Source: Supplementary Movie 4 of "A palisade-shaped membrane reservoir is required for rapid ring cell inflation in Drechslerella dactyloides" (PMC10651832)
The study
The fungus makes constricting rings from its hyphae when nematodes are present. Each ring has three ring cells and two stalk cells, and ring cells can swell inward within 0.1-1 s to hold a nematode passing through the lumen. The authors follow rings from formation through maturation to inflation and ask where the extra plasma membrane for swelling comes from.

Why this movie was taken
It is part of the basic description of ring development, and shows a live nematode (Caenorhabditis elegans, added to induce rings) at an "immature" ring, meaning one that is morphologically complete but newly formed. The fungus appears to be the unmodified wild-type strain; the movie description gives no genotype. Transmitted-light microscopy, single view; no fluorescent marker is described, and the greenish tint is not stated to report anything. No clock or scale bar is visible in the frames supplied; frame interval is not stated, and many frames are repeats.

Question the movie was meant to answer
How do a newly formed ring and a nematode behave when they meet?

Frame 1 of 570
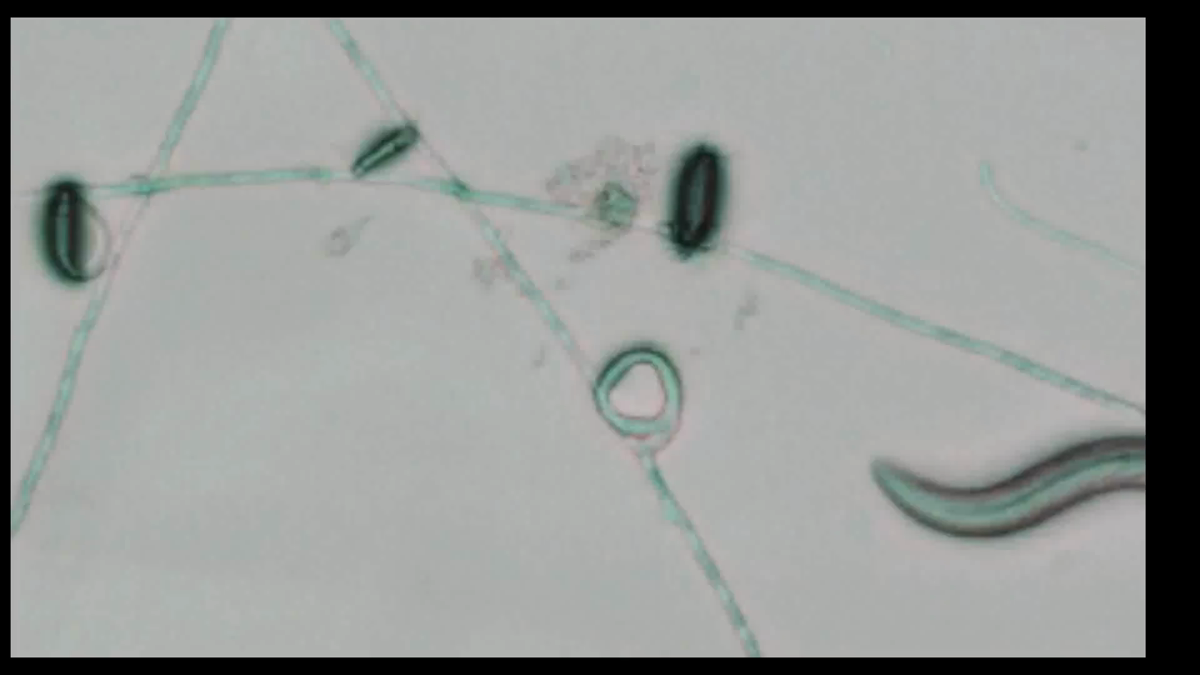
The fungus is holding its traps open: a ring facing us near the centre has a clear lumen, so its ring cells have not swollen. That lumen is bounded by three gently curved sides, as expected from three arched ring cells joined end to end, and a short stalk ties the ring to its parent hypha. Other rings on the neighbouring hyphae stand nearly edge-on as dark, smooth ellipses. Their lumens are hidden, but in the study's capture movie (Supplementary Movie 1) inflated rings seen edge-on show rounded lobes; none shows here, so they are probably unfired too.

In mature rings of constricting species, a nematode touching the inner face triggers signalling that includes cyclic AMP, inositol trisphosphate and calcium, and the ring cells triple their volume within about 0.1 s (PMC3924618). The wall must yield and the plasma membrane must enlarge far faster than ordinary growth allows, so a ring can look finished before it is able to fire. In this species, newly formed rings need several more hours before they can inflate (PMC9769606). The test here is whether a newly formed ring responds to contact. Transmitted light cannot show its age or membrane reserves, and the open ring is only probably the immature one.

The nematode lies off to one side, bent in the curve of a crawling posture, with one tapered end toward the open ring. Its trunk is about as wide as the lumen, so entry would probably press on the ring cells. They have not touched yet.

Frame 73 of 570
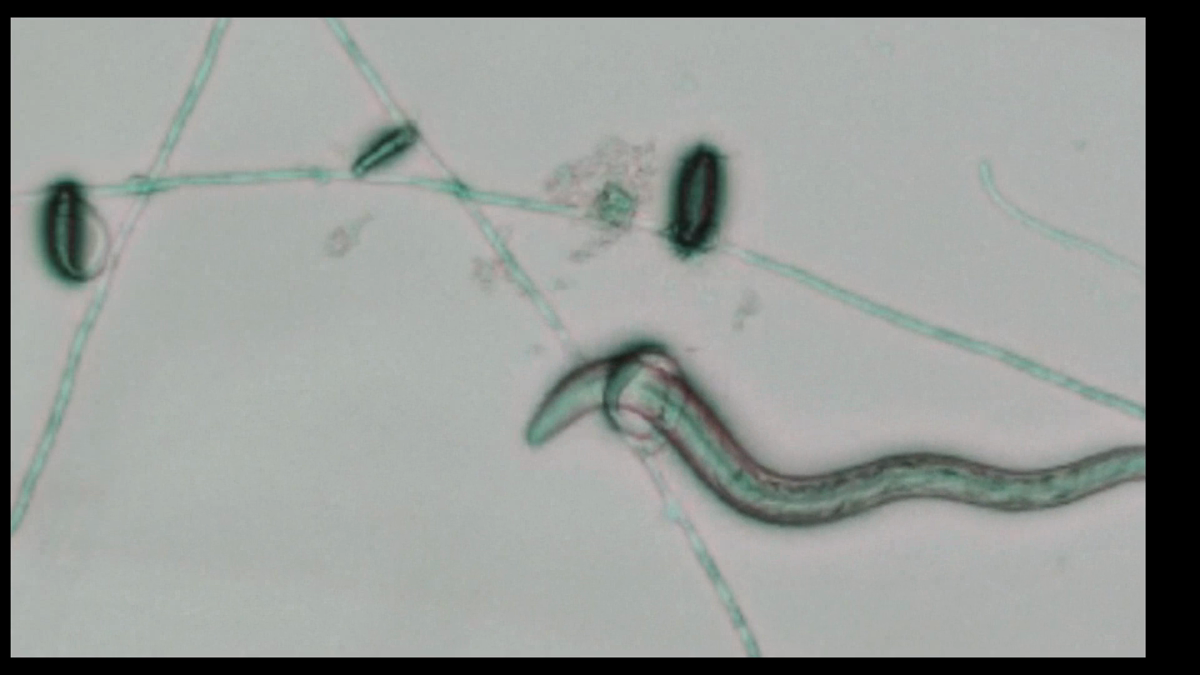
The ring is now in contact with the nematode but has not visibly closed on it. The worm crawled in by body undulation, its leading end (probably the head) reached the lumen, and it then pushed out beyond the far rim. That end swung one way, briefly out of focus, then the other, while more body emerged. Continued sliding argues against a grip, because inflated ring cells would pin or indent the body, and no such waist is visible.

The body nearly fills the lumen, so it probably rubs the inner faces of the ring cells. Contact has already lasted more than one bend of the worm without closure, which is what an immature ring would do, perhaps lacking sensing, wall loosening or membrane reserve; the movie cannot separate these. The delay alone proves little yet. The swelling itself takes a second or less, but in the study's capture movie a ring that later fires first lets the worm slide within it through several bends. The ring cells' outlines look thinner and paler, but the worm and a probable tilt or focus change obscure them, so slight swelling cannot be excluded.

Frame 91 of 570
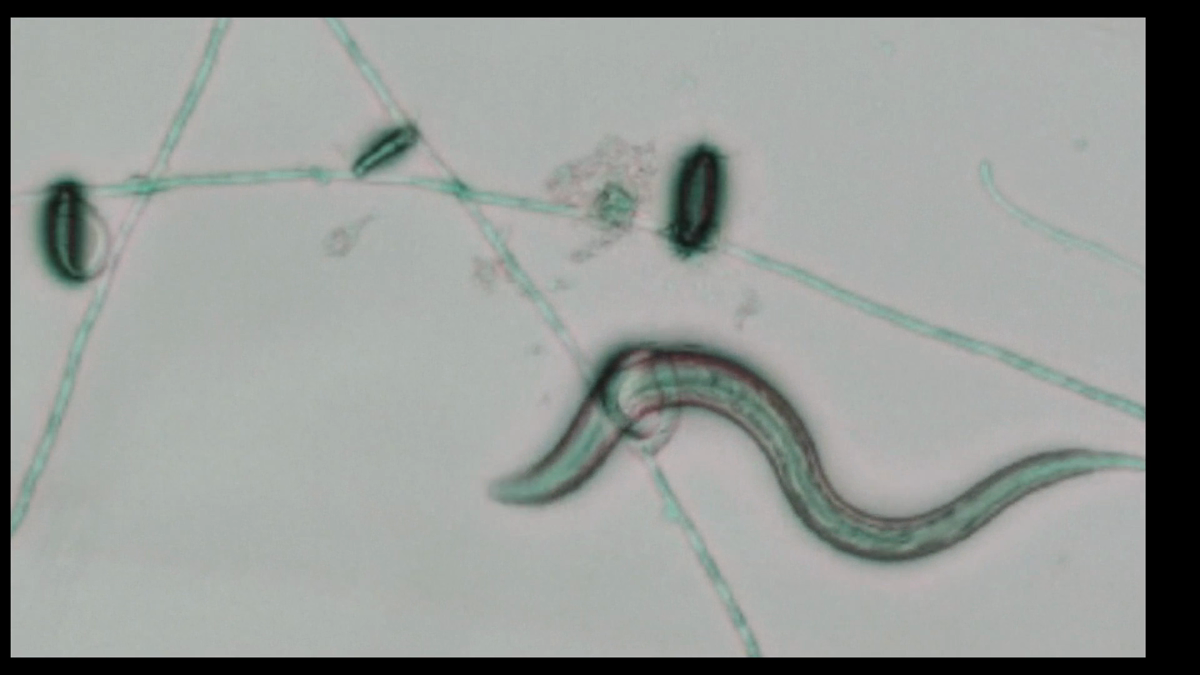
The ring still has not visibly fired, even as the nematode pushes farther through it. About one body width more of the leading end has emerged beyond the rim, and the tapering rear, probably the tail, has come into view. The ring cells' thin outlines still cross the body, with no thick bulges and no sharp waist, so the wider trunk now reaching the lumen has not been clamped.

The worm's progress is small for the effort. On its free approach to the ring it covered about 13 pixels per frame, whereas it now gains about 3. Its bends deepen and travel toward the tail, as its muscles contract in a forward-crawling wave, yet the trunk bends shift rearward over the ground. In crawling without slip, bends stay nearly fixed on the ground, so the worm is slipping here. Snug passive friction from the uninflated ring is a likely cause, although the awkward turn through a ring lying flat, or poor traction, could contribute. Longer rubbing without closure adds to the case that contact alone does not trigger this ring, but slight swelling could still be hidden.

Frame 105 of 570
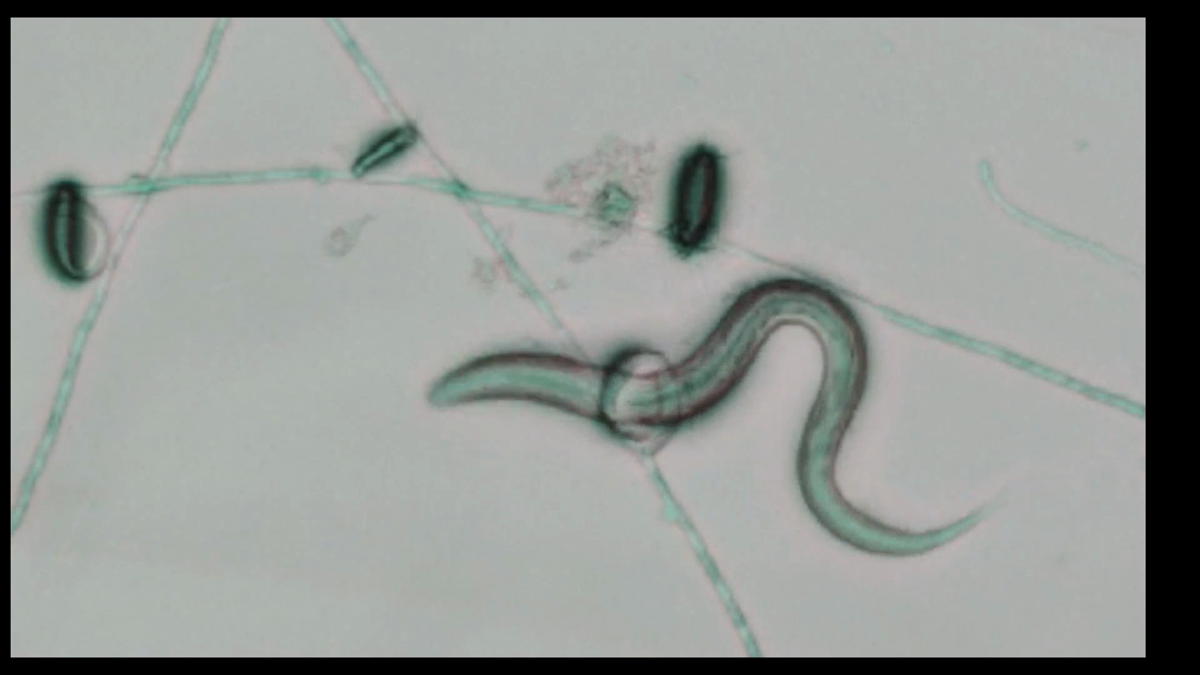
The ring is slowing the nematode without stopping it, and its cells still show no distinct firing step. The leading end gains a further half body width or so, close to the slow pace of the last interval, while the worm's tail comes forward much faster. The trunk between ring and tail therefore folds into a deeper bend. That bend moves tailward as the body-wall muscles keep driving a forward wave, and the freed end sweeps back and forth beyond the rim. The worm is motile but meets resistance where it crosses the ring.

The ring's outer size stays about the same. Pale areas beside the body were already present and look clearer as worm and ring shift, so they could be open lumen, tilted ring-cell wall or slight swelling. Snug passage of the thicker trunk through an unfired, immature ring remains the likelier cause, because sliding continues. Partial inflation remains possible.

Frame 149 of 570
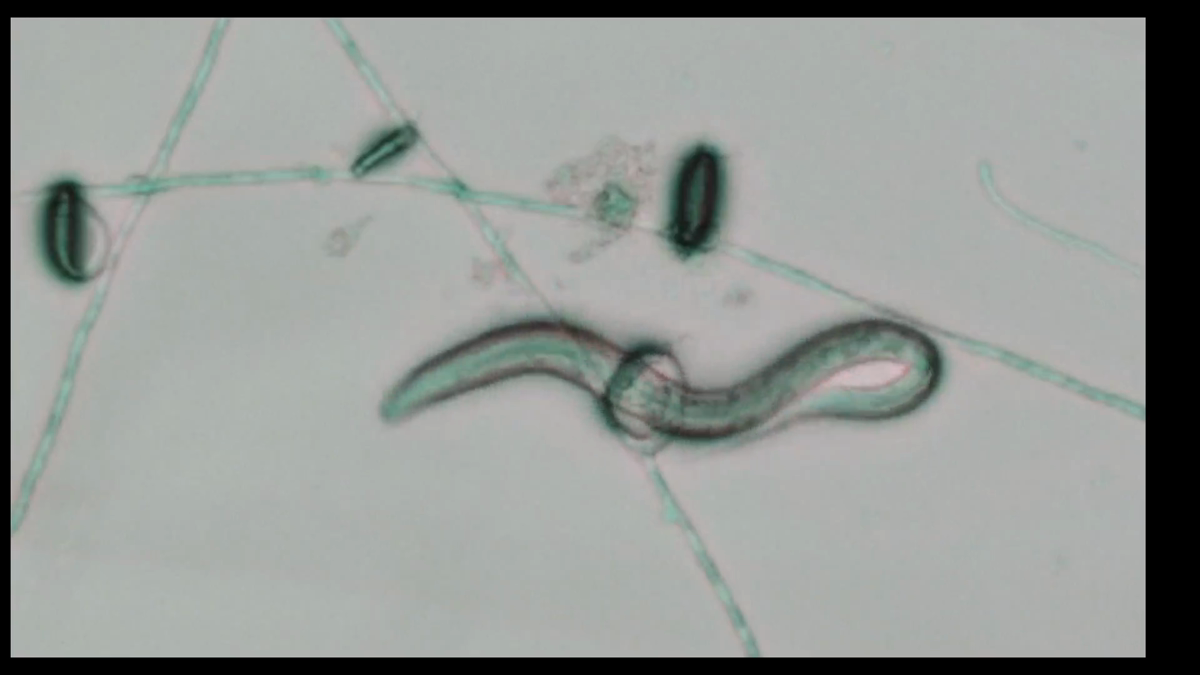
The ring is still acting as a tight, anchored collar rather than a closing trap. The nematode keeps crawling forward against it: fresh bends start in the freed end as it swings from side to side, cross the ring and run tailward. The muscles on both sides of the ring are therefore still working in sequence, with no sign of a block at the collar.

The leading end gains somewhat more than a body width, so the slow forward creep continues, which argues against a firm grip. The rear nevertheless arrives faster than the trunk can pass, and it folds into a hairpin with the tail drawn up beside the trunk. Friction on the thicker trunk probably causes this buckling.

The ring rocks as the worm bends but stays tethered by its stalk. Its cells show no sudden inward bulge, and their changing outlines fit tilt. Prolonged rubbing without visible firing still suggests immaturity, though slight swelling remains possible.

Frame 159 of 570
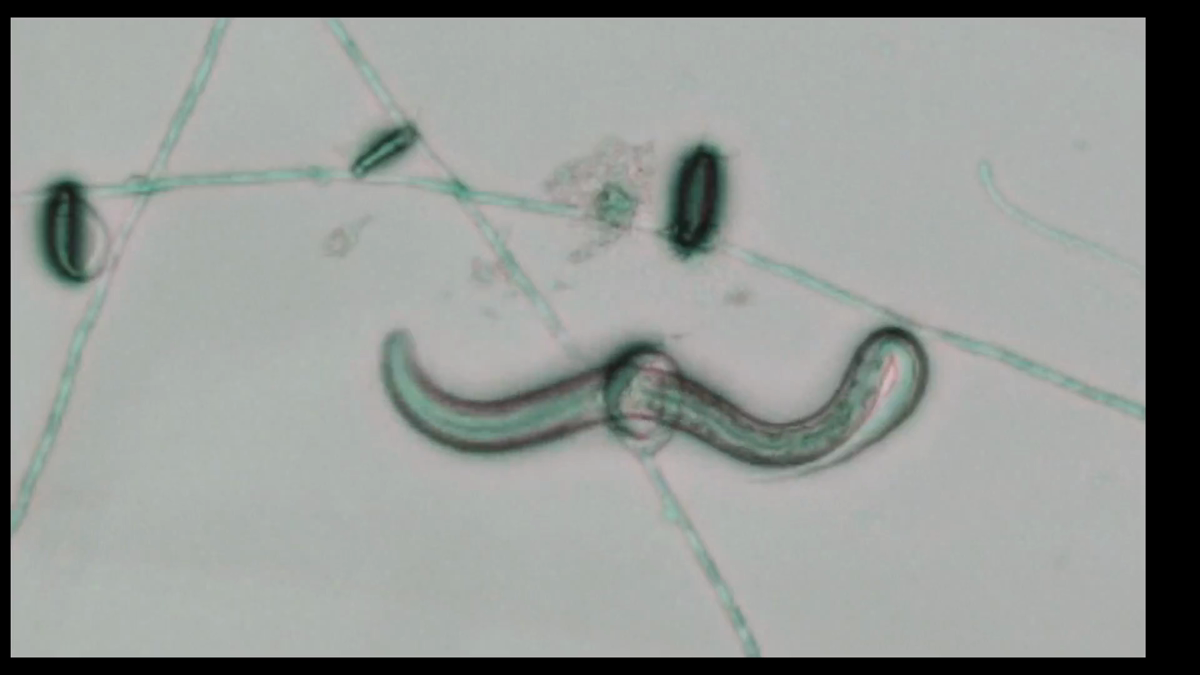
The nematode completes another forward stroke against the ring but turns almost none of it into passage. Its freed end curls one way, straightens, then curls the opposite way as body-wall muscles on alternate sides contract. The earlier bend meanwhile runs back to the ring, and the next one along the trunk shifts tailward. The length beyond the rim barely changes, so the collar again offers enough resistance to make the waves slip. The rear takes up the unused motion, its hairpin squeezing nearly shut with the tail still folded beside the trunk.

The ring cells show no sudden swelling. The body does look slightly narrower where it crosses the ring, with pale zones beside it, which softens my earlier statement that no waist was visible. This was already so at the start of the interval, so it could be a tight collar pressing on a soft cuticle, tilt, or slight swelling that began earlier. The ring stays anchored by its stalk as the worm pulls.

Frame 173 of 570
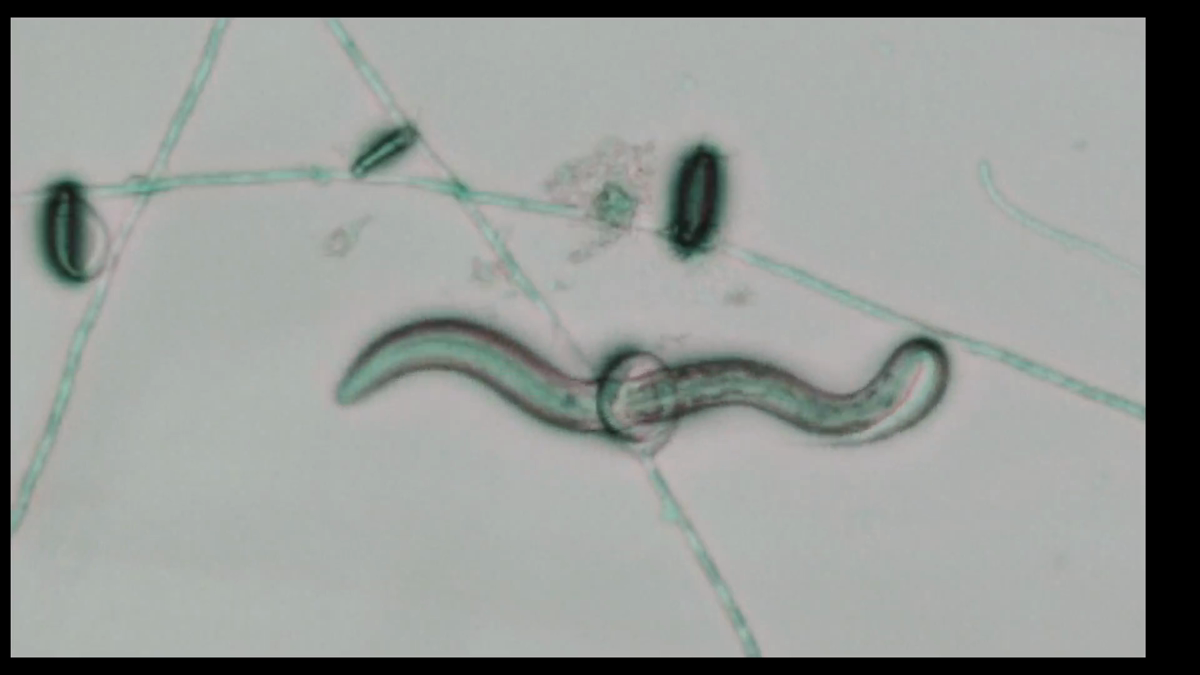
The nematode drives another forward wave through the ring, which still resists it without visibly firing. Its freed end straightens and curls the opposite way, the previous bend travels back to the ring, and bends behind the ring keep moving tailward. The muscle cycle is therefore intact on both sides.

The worm inches through: a dark internal spot emerges from the collar and ends a little farther ahead of it, a gain of perhaps half a body width. A firmly clamped body should not creep like this, although stretching could contribute. Behind the ring, the folded tail loop shifts away rather than following, so much of the thrust is still lost to slip.

Tissue behind the ring is granular, as expected for intestine, while the front is smoother. The spot may be the grinder at the rear of the pharynx, which would support the leading end being the head.

The ring cells' outlines change only with slight tilt, and the pale zones do not clearly thicken. Snug friction still fits best; slight earlier swelling remains possible.

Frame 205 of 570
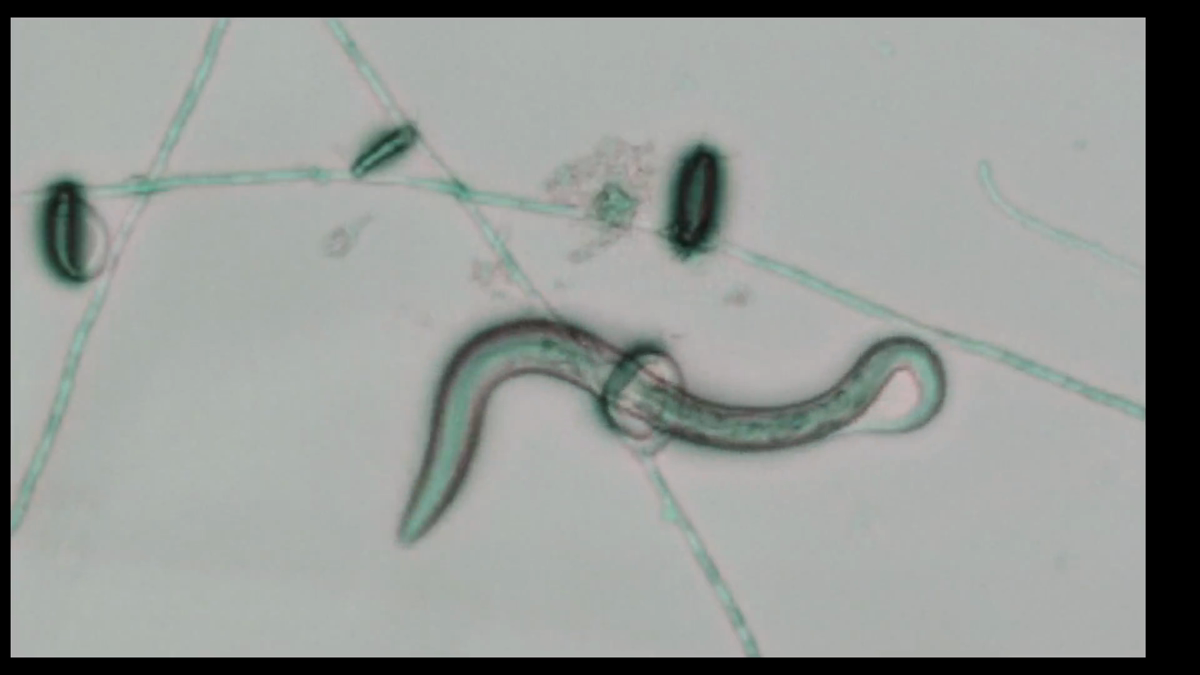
The nematode keeps creeping through the tight collar with no visible firing of the ring. Its freed end swings across and back once, so body-wall muscles complete roughly another full bending cycle. That cycle nets most of a body width: the dark internal spot, probably the grinder, moves from just outside the ring to about that much farther ahead. Granular tissue now shows between the spot and the ring, as expected if the front of the intestine is following the pharynx through.

The body still narrows at the ring even though a new stretch of trunk occupies it. The narrowing therefore stays with the ring as tissue passes, which fits elastic squeezing of a pressurized body by a snug lumen; stretching or slight earlier swelling could still contribute.

Behind the ring, the tail hairpin opens late into a wider loop, so the rear is rebending but has not pulled free. The ring cells' apparent thickness changes with their tilt as the worm bends, with no lasting inward bulge.

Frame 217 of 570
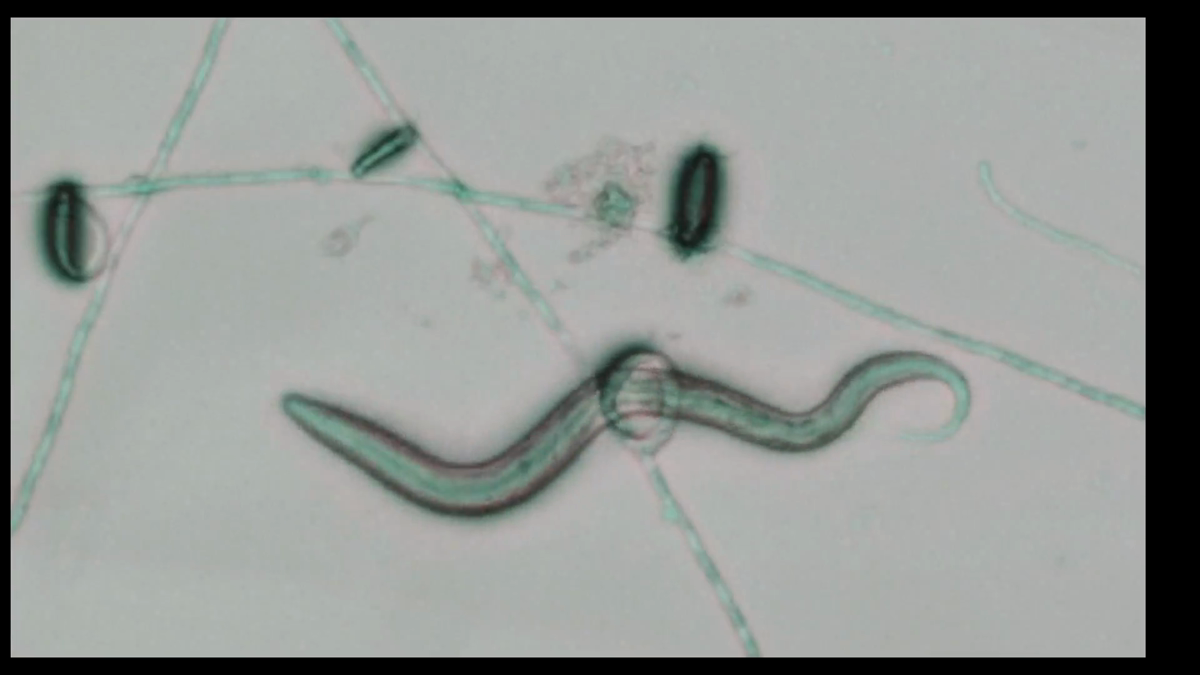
The nematode wins a little more passage with another bending stroke, and the ring still resists without a visible firing step. Its freed end sweeps across and curls the other way, so the contracting body-wall muscle must switch sides. The earlier bend, meanwhile, runs back into the ring. The probable grinder moves roughly another half body width ahead of the collar, with more granular, probably intestinal tissue behind it. This continued creep argues against complete clamping.

Behind the ring, the trunk bend moves tailward and flattens while the tail loop opens into a free hook. The loop shifts away from the ring rather than following, so part of this wave slips and reshapes the rear instead of feeding it through.

The ring turns more face-on, and a rounded inner contour crosses the body. Its appearance changes gradually with the worm's swing, so tilt is the likelier cause, but slight swelling remains possible. Repeated rubbing without obvious closure still fits an immature ring that acts as a snug passive collar.

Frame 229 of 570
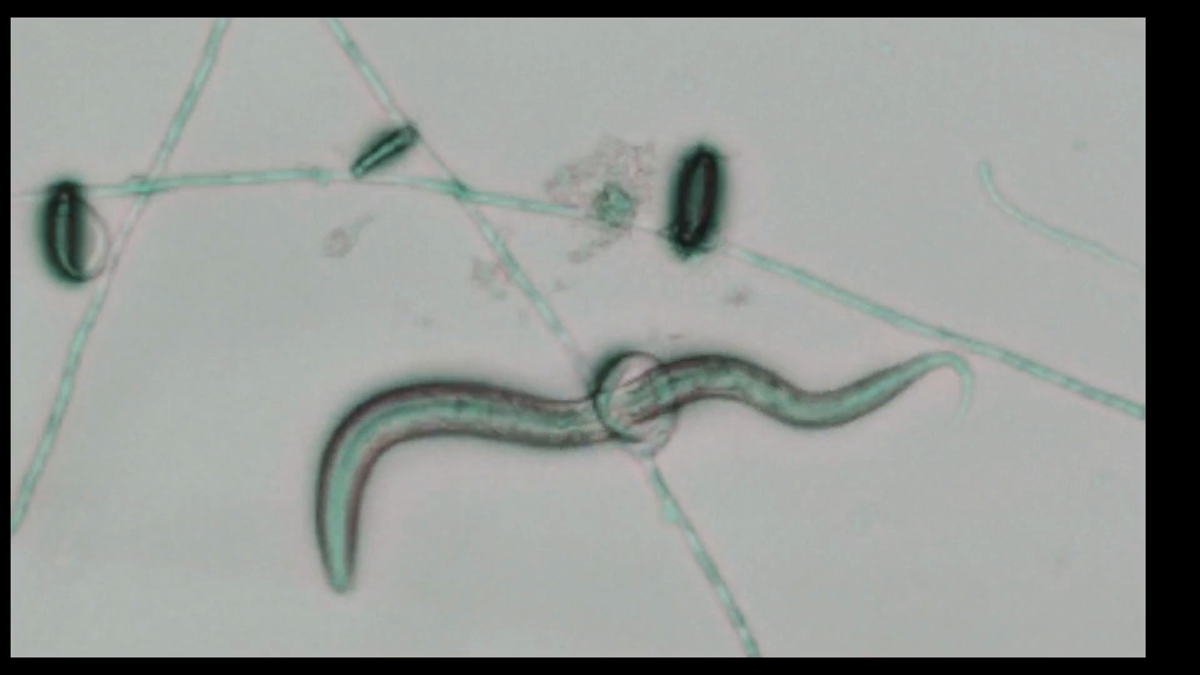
The nematode runs another forward bending wave through the ring and creeps on at its usual slow pace, while the ring still shows no firing step. Its freed end curls steadily to one side. The bend ahead of the ring flattens as it runs back toward it, and a new crest emerges just behind and travels tailward, so body-wall muscles keep contracting in sequence on both sides of the collar. The probable grinder ends most of a body width farther ahead, so the ring still lets tissue slide. Part of the wave also goes into the rear, where the tail hook opens.

The neck in the body is now plainer. As the trunk straightens across the ring, its outline tapers just ahead of the rim, and fine lengthwise lines run through the crossing, probably compressed tissue or creased cuticle. This strengthens the case for real squeezing over a tilt illusion. The ring cells tilt without a sudden inward bulge, so a tight fit remains likelier, though earlier partial swelling would look similar.

